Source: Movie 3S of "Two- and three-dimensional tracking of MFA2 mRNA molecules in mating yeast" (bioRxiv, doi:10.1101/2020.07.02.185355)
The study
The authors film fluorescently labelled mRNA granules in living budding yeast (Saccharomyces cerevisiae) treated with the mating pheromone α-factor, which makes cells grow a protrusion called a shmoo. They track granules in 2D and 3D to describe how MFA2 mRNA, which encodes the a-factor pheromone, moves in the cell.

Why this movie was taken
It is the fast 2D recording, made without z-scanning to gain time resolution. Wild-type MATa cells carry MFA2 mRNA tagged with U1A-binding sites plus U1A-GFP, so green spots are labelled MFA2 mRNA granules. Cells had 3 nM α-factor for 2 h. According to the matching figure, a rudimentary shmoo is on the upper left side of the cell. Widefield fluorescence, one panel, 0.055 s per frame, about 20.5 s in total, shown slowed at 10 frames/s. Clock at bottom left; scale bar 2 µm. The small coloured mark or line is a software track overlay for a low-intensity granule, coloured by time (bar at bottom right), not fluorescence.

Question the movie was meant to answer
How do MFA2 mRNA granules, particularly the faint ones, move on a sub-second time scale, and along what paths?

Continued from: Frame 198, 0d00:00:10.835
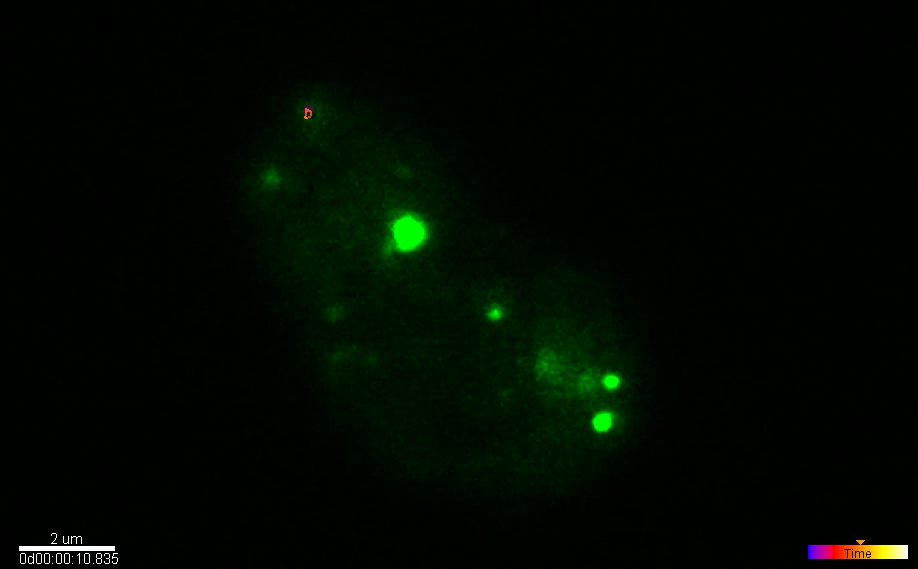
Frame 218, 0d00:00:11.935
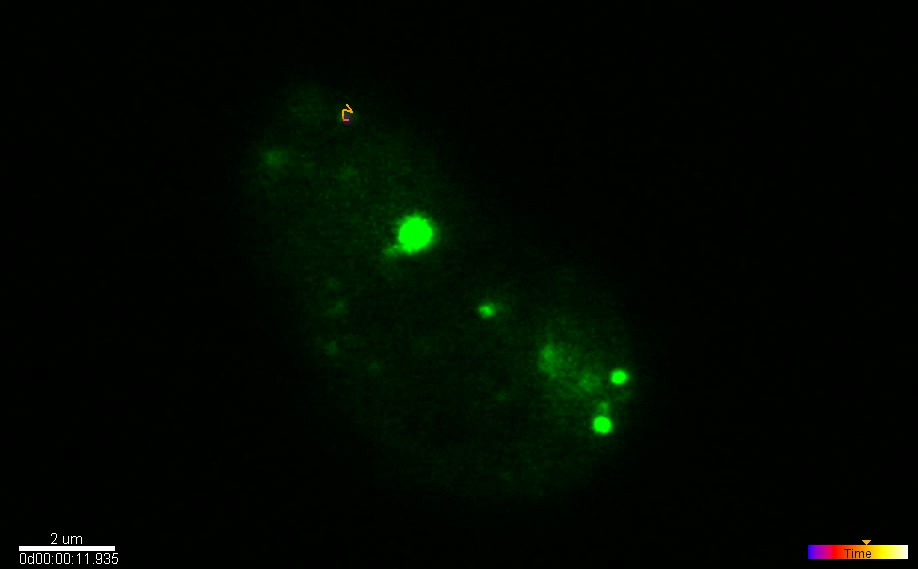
The tracked faint MFA2 granule is not anchored near the shmoo tip: it crosses the tip region sideways, covering about 0.85 µm in 0.7 s by 11.55 s, then eases back from the edge by roughly 0.25 µm. The earlier dwell was therefore brief confinement at most. About 1.2 µm/s is within a class V myosin's range, and a cortical guide is possible, but the track bends and runs neither to nor from the tip, so diffusion in a narrow space remains plausible. The other shmoo granule shifts about 0.4 µm tipward by 11.39 s, then stalls and blurs, so the two do not share a path.

At the opposite end, the bright pair widens from 0.95 to about 1.05 µm, mostly through one partner. A faint granule becomes distinct between them, about 0.4 µm from the other partner, probably by entering focus; budding from it is not shown.

The dominant granule's lobe now persists throughout, still attached. The mid-cell granule elongates slightly, with haze beside it that may be its companion returning.

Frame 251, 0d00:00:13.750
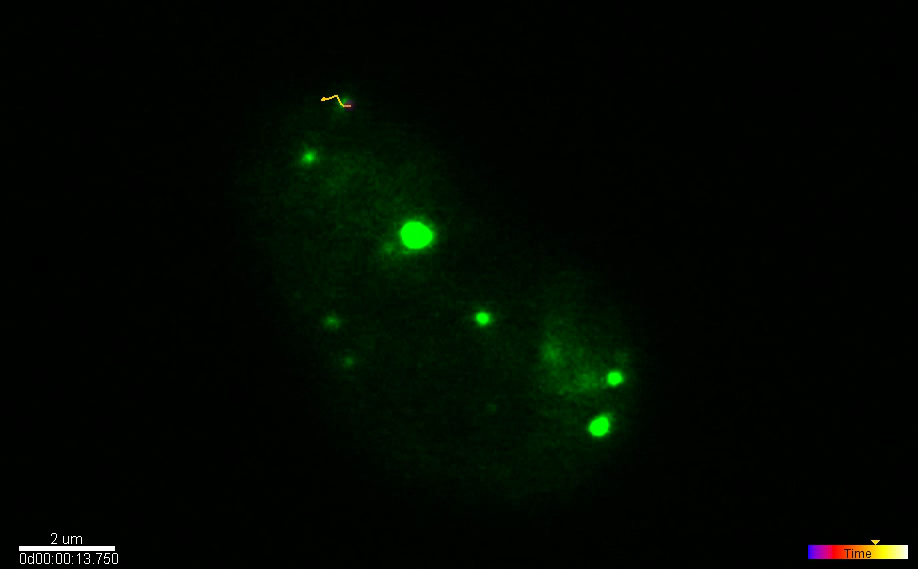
The faint MFA2 granules keep exploring the shmoo without settling. The tracked granule reverses, drifting about 0.6 µm back from the tip by 12.87 s and a little farther by 13.04 s. The straight 1.3 µm segment that then carries the track to the tip is not a return: it would need over 20 µm/s, and a faint spot is already visible at its tip end from 12.93 s, before the switch. The original granule probably stayed near the segment's rear end, where a spot sharpens about 0.2 µm away by 13.37 s. The newly followed granule hardly moves for about 0.3 s, then crosses the tip region sideways by nearly 0.6 µm in 0.33 s, which is motor-compatible in speed but not delivery.

The brighter shmoo granule advances 0.4-0.5 µm tipward, pauses, returns and shifts sideways, favouring confined diffusion.

At the far end, the faint granule comes to overlap its bright neighbour, which looks larger and elongated. Docking is possible, but overlap in depth or refocusing would look the same. The pair's spacing stays near 1.05 µm. The dominant granule's lobe remains as haze, still without clear release.

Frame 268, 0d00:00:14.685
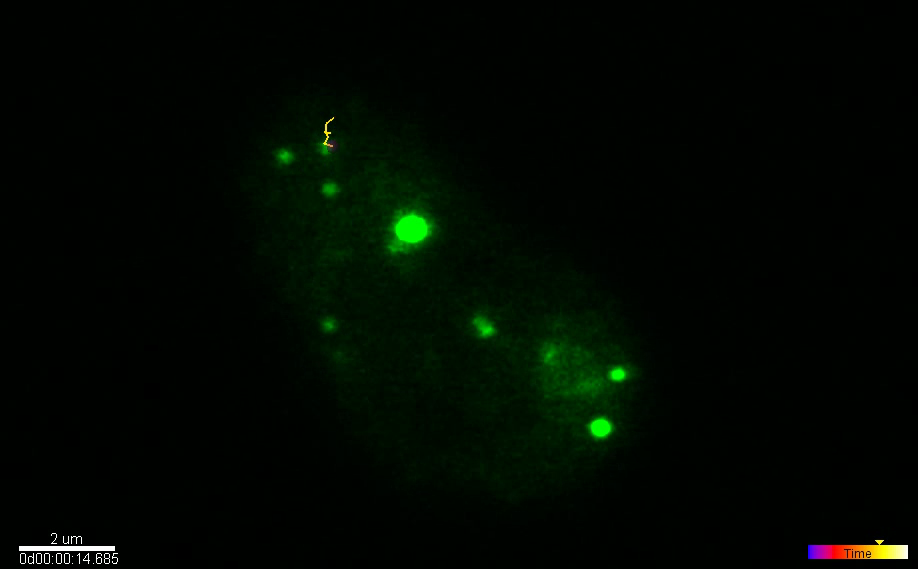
The tracked faint MFA2 granule now retreats from the shmoo tip: it shifts about 0.35 µm by 14.0 s, lingers until about 14.2 s, then moves sideways and back in uneven steps, for roughly 0.9 µm net over the interval. The tip position was therefore another brief visit, not anchoring. The backward direction opposes tip-directed myosins, and the halting pace fits diffusion better than steady retrograde actin flow.

Beside the brighter shmoo granule, a faint spot sharpens at 13.9 s. A spot was already visible there at 13.3-13.5 s, so this is more likely the granule followed before the track switched, regaining focus, than a piece splitting off. The two separate from about 0.35 to 1.15 µm, and the brighter one dims as it goes, probably through depth.

The mid-cell granule again resolves into two lobes about 0.3 µm apart, which then rotate, suggesting its companion has returned and supporting a loose link or shared pocket. At the far end, the elongated granule rounds up; docking remains unproven because its faint neighbour may simply have left focus. The dominant granule keeps its lobe.

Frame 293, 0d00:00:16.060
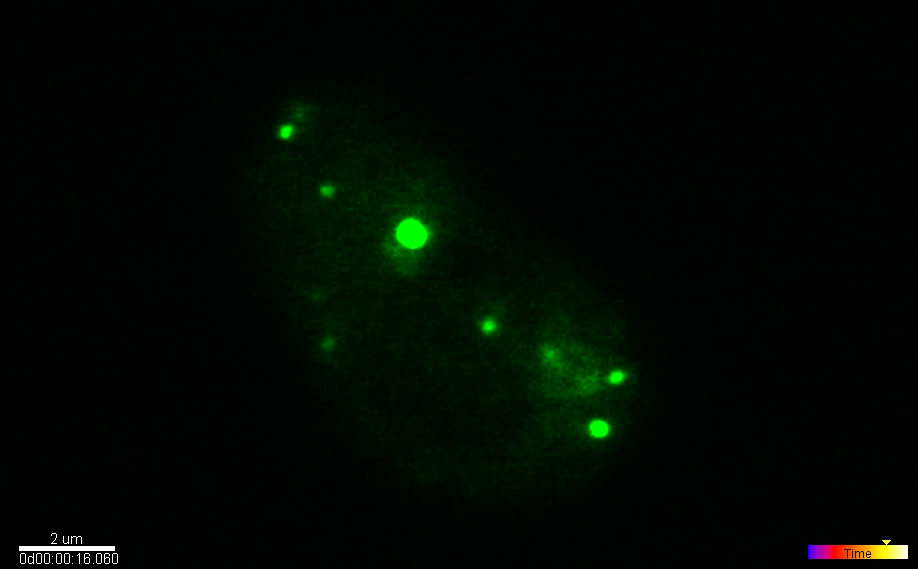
The shmoo's faint MFA2 granules follow separate courses, and none shows clear delivery. The outer of the two that parted moves about 0.3 µm tipward by 14.9 s, then wanders within roughly 0.3 µm near the margin, which suggests brief confinement. Its partner jitters without net progress, leaving them about 1.5 µm apart. The outer granule has brightened again, so its earlier dimming was probably loss of focus.

The tracked granule hovers until about 14.85 s and is then undetected for two frames. Its trail next leaps roughly 0.7 µm tipward and turns back sideways toward the outer granule before detection ends. Even spread over the whole gap, the leap would need about 4 µm/s, faster than Myo2-driven vesicles, so mislinking is likely; haze near the tip at the end may be the same granule out of focus.

On the flank, one granule fades as its rear neighbour sharpens, more likely an exchange in focus than one granule travelling. The mid-cell lobes merge into one spot, through overlap or depth, while the far-end pair stays confined and the dominant granule's lobe softens to haze.

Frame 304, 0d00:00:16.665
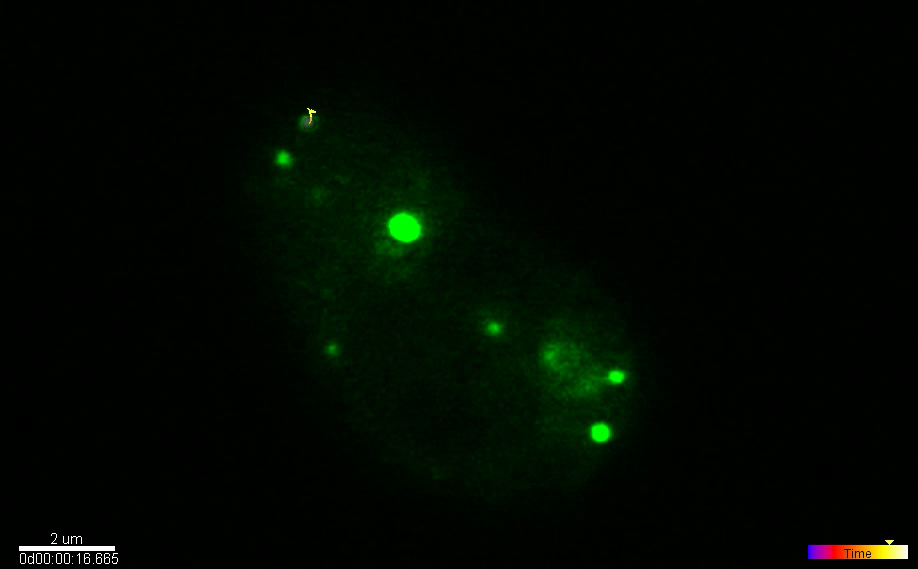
One faint MFA2 granule now makes a sustained retreat. The outer shmoo granule slides along the margin, away from the tip, covering about 0.6 µm in 0.6 s with little visible reversal, so its earlier stay near the tip was temporary. At nearly 1 µm/s, its direction opposes class V myosins, but its pace is within the 0.5-1 µm/s at which actin cables extend away from their growing ends (PMC4480850), so riding on a cable is possible; diffusion along the narrow margin or local flow is equally plausible. The dominant granule shifts about 0.2 µm the other way early on and then holds, arguing against whole-cell drift.

The haze at the tip is picked up by the tracker, supporting a granule out of focus there. It moves back, then tipward, then back again within roughly 0.4 µm. That suggests confinement by the narrow tip or brief tethering, not anchoring.

The inner shmoo granule fades to haze with little lateral movement, probably leaving focus. The diffuse far-end patch now looks ring-like, compatible with an organelle's outline or a defocused granule, while the bright pair beside it stays confined.

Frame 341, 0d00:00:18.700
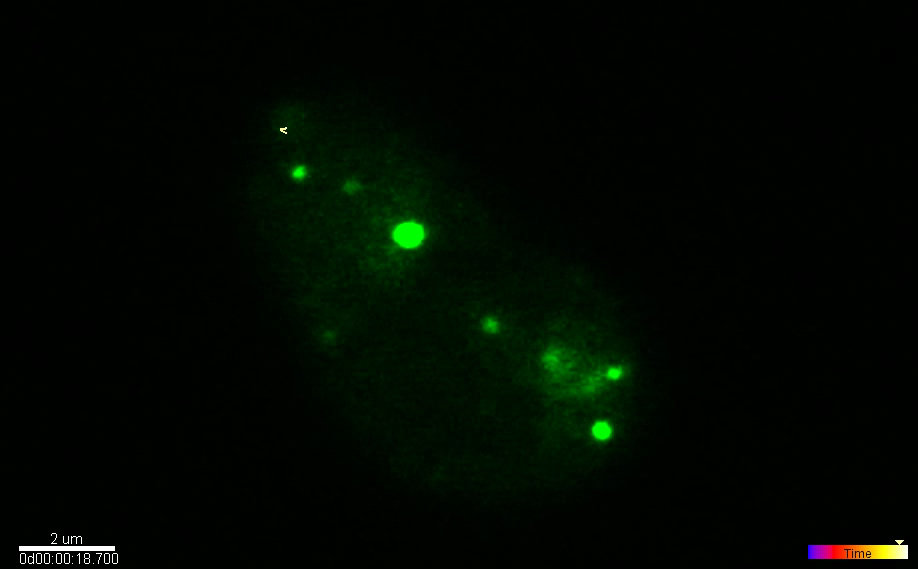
The shmoo granules now mostly move across the shmoo rather than toward its tip. The tracked tip granule sweeps sideways by about 0.7 µm in 0.66 s, lingers until about 17.7 s, then swings partly back. This resembles diffusion along a narrow, curved space, with cortical guidance possible. Only haze remains at the tip by 18.7 s, so the short new track beside it may not follow the same granule.

The outer granule's retreat runs on for about 0.35 µm, then reverses. It next holds within roughly 0.1 µm until about 18.4 s before slipping back again, weakening a directed rearward run. The inner granule regains focus and crosses toward the opposite flank, about 0.7 µm in 1.4 s, supporting its earlier loss by depth.

The dominant granule creeps back about 0.2 µm late on, its lobe now only haze. The flank granule dims while shifting slightly tipward; the mid-cell granule jitters within 0.3 µm, and the far-end pair stays confined.

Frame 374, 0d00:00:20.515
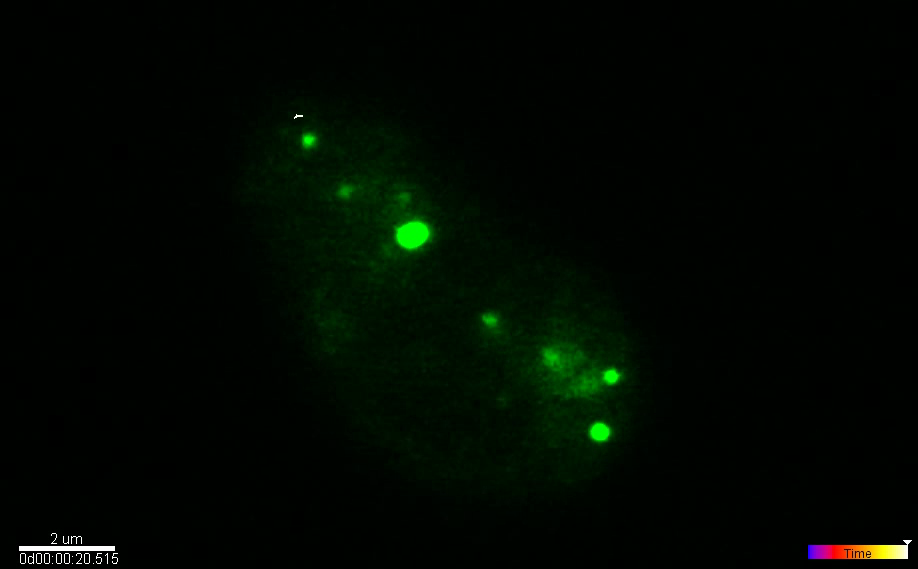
At the end of the recording, the outer MFA2 granule reverses its retreat and ends about 0.7 µm nearer the shmoo tip. It advances by about 0.25 µm, drops out of focus near 19.3 s, then sharpens and reaches its furthest point by 19.9 s before slipping partly back. Averaging only 0.4 µm/s, this stop-and-go return fits confined diffusion at least as well as an actin-guided motor, assuming it is one granule throughout.

The tracker detects faint signal near the tip only briefly, mainly from about 20.0 s, too little to show anchoring. The inner granule wanders within about 0.4 µm. A faint spot becomes distinct about 0.85 µm from the dominant granule, but on a different side from the lobe, so another granule entering focus is likelier than the lobe finally detaching.

The mid-cell and far-end granules barely shift, and the flank granule fades to haze. Over 20 s, faint granules explore the shmoo with occasional motor-compatible moves, but stable delivery is never shown.

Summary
In this pheromone-treated MATa cell, U1A-GFP reports MFA2 mRNA gathered in granules of very unequal load. Earlier work suggests that transport and local retention bring this mRNA to the shmoo; later imaging of endogenously tagged MFA2 found it in the cell body instead (PMC8137142), so the question is open. Here, the brightest granules mostly stay local: the dominant one, set back from the tip, shifts by about 0.2 µm at a time, and the far-end pair remains at the opposite pole throughout. Faint granules roam more. One moves 0.85 µm away from the shmoo by 0.825 s, then returns about 0.5 µm and fades. From about 5 s, tracking centres on the shmoo, where granules advance (6.2-7.5 s), overlap and part (7.9-8.6 s), make a fast tipward move (8.8-9.13 s), slide back along the margin (10.2-10.7 s), cross the tip region (10.8-11.55 s) and retreat (13.75-14.7 s). Late reversals continue to 20.5 s. Many granules fade and return, probably by changing depth. Visits to the tip are brief, and lasting delivery is not seen.

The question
The movie answers this partly. Faint granules alternate sub-second jitter of 0.1-0.2 µm with excursions of 0.3-1 µm, following bent, reversing paths, some along the shmoo margin. Clearly visible shmoo granules spread at roughly 0.04-0.08 µm²/s, flank and mid-cell granules at 0.01-0.02, and the far-end pair at 0.002-0.005; freely moving yeast mRNAs elsewhere give about 0.03-0.04 (PMC3281097). Over 0.44 s, shmoo granules show no net tipward drift (mean near zero, spread about 0.2 µm) and successive steps tend slightly to reverse, as expected for confined diffusion. The clearest displays are the small hook at 3.245 s, the margin advance by 7.48 s, the tip crossing at 11.935 s and the sideways sweep at 18.7 s. Apparent speeds of 0.6-2 µm/s overlap a class V myosin's range, and Myo4, which carries other yeast mRNAs, is the likelier candidate: the study reports no apparent shmoo translocation in myo4Δ. Yet in its myo4Δ movie bright granules still jitter about as much as bright ones here, so jitter itself need not involve Myo4. Mechanism stays unresolved because actin is unlabelled, depth is lost and tracks are short; the displayed trails also switch or probably switch granules near 0.9, 5.7, 8.2, 13.1 and 15 s.

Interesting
1. The dominant granule repeatedly extends and withdraws a lobe (5.2-13.75 s), always on the same side; the spot seen nearby at 20.5 s lies on a different side and does not show release. This could be a loosely docked mRNP or exchange of mRNA; confidence in docking is moderate, in exchange low. Fast 3D imaging with two-colour mRNA labels and photobleaching of the large granule would test it.

2. The mid-cell pair parts, rejoins and shifts together (2.8-5.2 s), suggesting a tether or shared pocket. Confidence is moderate, since one partner often leaves focus. Measure correlated displacement in 3D, with ER or P-body markers.

3. The bright far-end pair remains opposite the shmoo, beside a diffuse patch that looks ring-like at 16.7 s. Their confinement is well supported, though each shifts separately; retention by an organelle or crowding is a guess. Label P bodies, ER, vacuole and nucleus, and compare mobility with and without latrunculin, which depolymerises actin, and with cells carrying U1A-GFP but no tagged mRNA.

